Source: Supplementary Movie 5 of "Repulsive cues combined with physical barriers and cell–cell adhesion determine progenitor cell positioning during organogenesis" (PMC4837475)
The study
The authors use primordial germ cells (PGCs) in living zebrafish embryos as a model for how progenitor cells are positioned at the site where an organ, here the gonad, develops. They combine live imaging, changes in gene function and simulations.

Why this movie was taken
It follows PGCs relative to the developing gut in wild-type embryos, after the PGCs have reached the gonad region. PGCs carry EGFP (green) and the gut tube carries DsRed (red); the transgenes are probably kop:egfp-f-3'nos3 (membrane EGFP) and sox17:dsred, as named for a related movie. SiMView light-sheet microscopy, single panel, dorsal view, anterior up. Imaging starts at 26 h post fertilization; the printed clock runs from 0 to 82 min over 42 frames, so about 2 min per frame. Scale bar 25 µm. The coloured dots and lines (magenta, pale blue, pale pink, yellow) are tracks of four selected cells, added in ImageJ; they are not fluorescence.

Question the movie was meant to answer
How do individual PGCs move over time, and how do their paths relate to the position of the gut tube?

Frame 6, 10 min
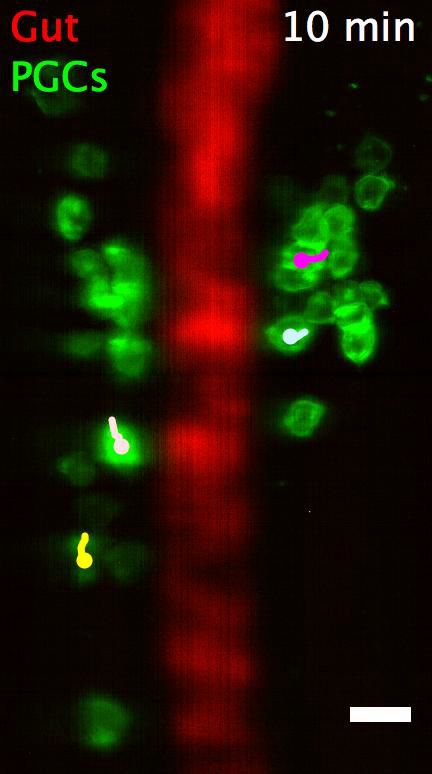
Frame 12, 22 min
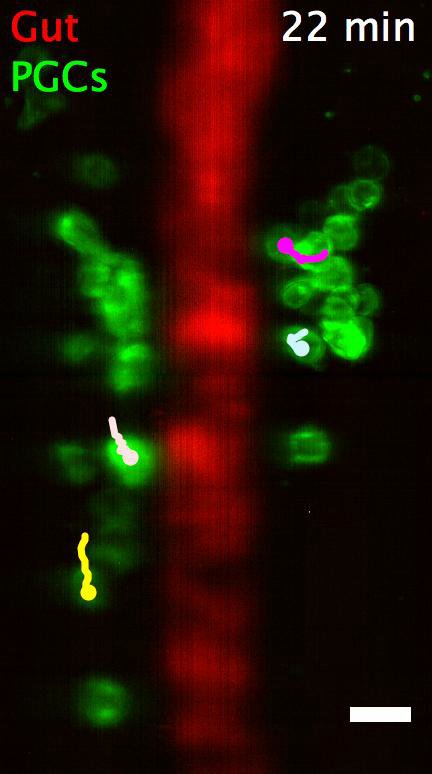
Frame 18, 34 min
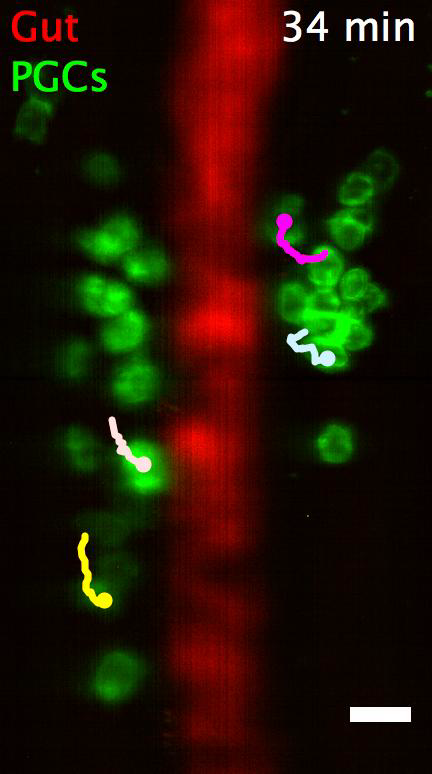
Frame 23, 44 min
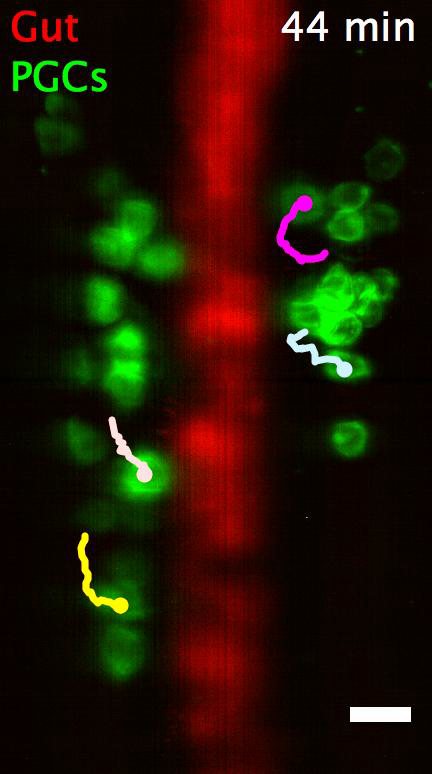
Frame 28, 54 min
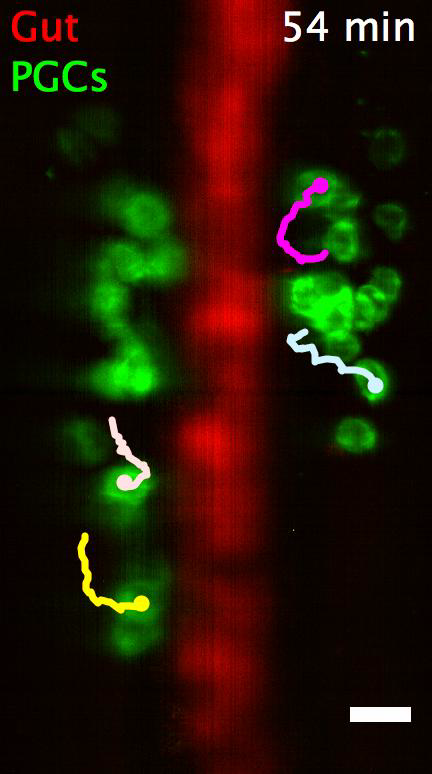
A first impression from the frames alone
Two separate PGCs retreat in parallel, in the same image direction in which a PGC across the gut approaches it. Frames: from about 22 to 44 min, the pale-blue-tracked PGC and the solitary PGC behind it, which are not in contact, both move away from the gut by a similar 16-18 µm. That is several times the gut's own shift. The yellow-tracked PGC on the other side moves in the same image direction, which for it means toward the gut. The dense cluster and several PGCs on the blurred side do not follow by the same amount, so rigid drift does not explain it. After about 46-66 min, several paths (pale pink, yellow, and the first reversed cell in its pair) swing the opposite way. Inference: a regional left-right tissue flow or a shared cue may contribute to both approach and retreat, so not every turn need be triggered by the gut. Asymmetric movement of lateral plate mesoderm is known around this stage at more anterior gut levels; a link here is speculation.

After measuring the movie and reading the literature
Two germ cells leave the gut side together
Two zebrafish germ cells that do not touch do move away from the gut over the same 22 minutes, but about a quarter of that shift is drift of the whole image, most other tracked cells hardly follow, and chance overlap of independently crawling cells is enough to explain the rest, although a weak shared cue could not be tested.

The decisive test, following the mesoderm around these cells in 3D, cannot be run: the movie has no somatic label and no depth. The same-stage, same-side repeat could not be run either, because no such pair could be tracked in Movie 1. What follows is narrower than a disproof of tissue flow.

Germ cells at the zebrafish gonad keep crawling. The first reader saw two separate cells move away from the gut together while a third, across the gut, moved the same way in the image. This is there: between 22 and 44 minutes they shift 19.0, 16.5 and 13.1 µm. The gut shifts 4-6 µm the same way, as does a speck beside it, and a fixed pixel slides across the frames, so they were position-corrected. Relative to the gut the pair still move 15.0 and 11.8 µm; drift alone is not the answer.

Of ten tracked objects, three share a large shift, six stay within about 3 µm, and one, right beside the blue cell, moves 8 µm the other way. That opposite movement held at four template sizes. The pair are not parallel in 2D: blue goes posteriorly, the gap closes from 41 to 24 µm, and they appear to meet at 56-62 minutes. Inside the claimed window their steps correlate negatively. The late 'opposite swing' is not common: pink leaves the gut while yellow still approaches.

Some results go against me. Seven of ten residuals are positive. Over the first 52 minutes the four tracks other than pink share a slow swing, with lag-5 correlations of 0.49 to 0.88; one of six exceeds what independent persistent walkers usually give. The tracks are few, and three were chosen by the authors to show turning. One speck moved much more than the gut, so embryo roll is possible. I also withdrew Movie 2 as evidence: it is a lateral view.

Using the paper's speed and persistence, about one cell in ten would shift 11.8 µm or more one way in 22 minutes; blue is at the fast end. A coincident pair among dozens of cells is therefore expected (inference). Fig. 6b shows the same tracks without subtracting gut drift. Asymmetric mesoderm movement is known at foregut level, but nothing here links to it.

Seen: the shifts, the drift, the mixed neighbours, the meeting. Untested: the cause. I put coincident crawling plus drift at about 75%, and a weak shared flow or cue at about 10%. The one remaining curiosity is a solitary cell that left without visible gut contact.

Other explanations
1. Weak regional flow or shared cue added to crawling, about 10%. For: positive slow correlations among four tracks and 7 of 10 positive residuals. Against: ring cell opposite, 6 of 10 near zero, negative correlation of the pair inside the claimed window.
2. Slow roll with depth-dependent shift, about 5%. For: one speck moves +34 px, and gut-midline subtraction cannot remove roll. Against: adjacent sharp cells move opposite ways. Depth not measurable.
3. PGC-PGC attraction, about 5%. For: the pair approach and appear to meet. One pair only.
4. Gut-contact reversal of both cells, about 3%. Possible for blue (centre 18 µm from the gut half-maximum edge at frame 8); the solitary cell was at least 23 µm away at every sampled frame (1, 8, 12, 17, 23, 27).
5. Drift or registration alone, about 2%: contributes 4-6 µm, not 16-19.

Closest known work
Nearest: PMC4837475 (source, opened): same movie, individual active motility, persistent random walk, turning at the gut. Left over here: the residual gut drift, this pair, and an apparent departure of the solitary cell without visible gut contact.
PMC8260996 (passages read): PGCs stay motile at the gonad and turn away from gut or notochord; those passages have no shared drift.
PMC5107609 (passages read): asymmetric left and right lateral plate mesoderm movement with gut looping and liver budding, 26-32 hpf, foregut level; same stage, different level and tissue.
PMC10110502 (abstract only): tissue context changes PGC protrusions; does not bear on this.

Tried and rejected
Movie 2 nuclear flow, measured in a check (0-4.5 µm along image x in frames 1-40, but one window 11.7 µm in frames 60-112): withdrawn as evidence, because image x is antero-posterior and one window moved a lot. Seam as registration marker: too faint. Pink dot by colour: failed, green centroid used. Solitary centroid jumps at frame 33 when blue abuts; only earlier frames used. Template tracks of topRing, ring2 and yellow slipped; rejected. First Movie 1 tracking gave too few tracks. Correlation over frames 1-27 does not settle it: independent persistent walkers give -0.73 to 0.73 at lag 5, so neither the positive nor the negative values are strong evidence. Template repeats vary: ring raw -3.7 to -7.0, solitary +13.2 to +16.1 µm.

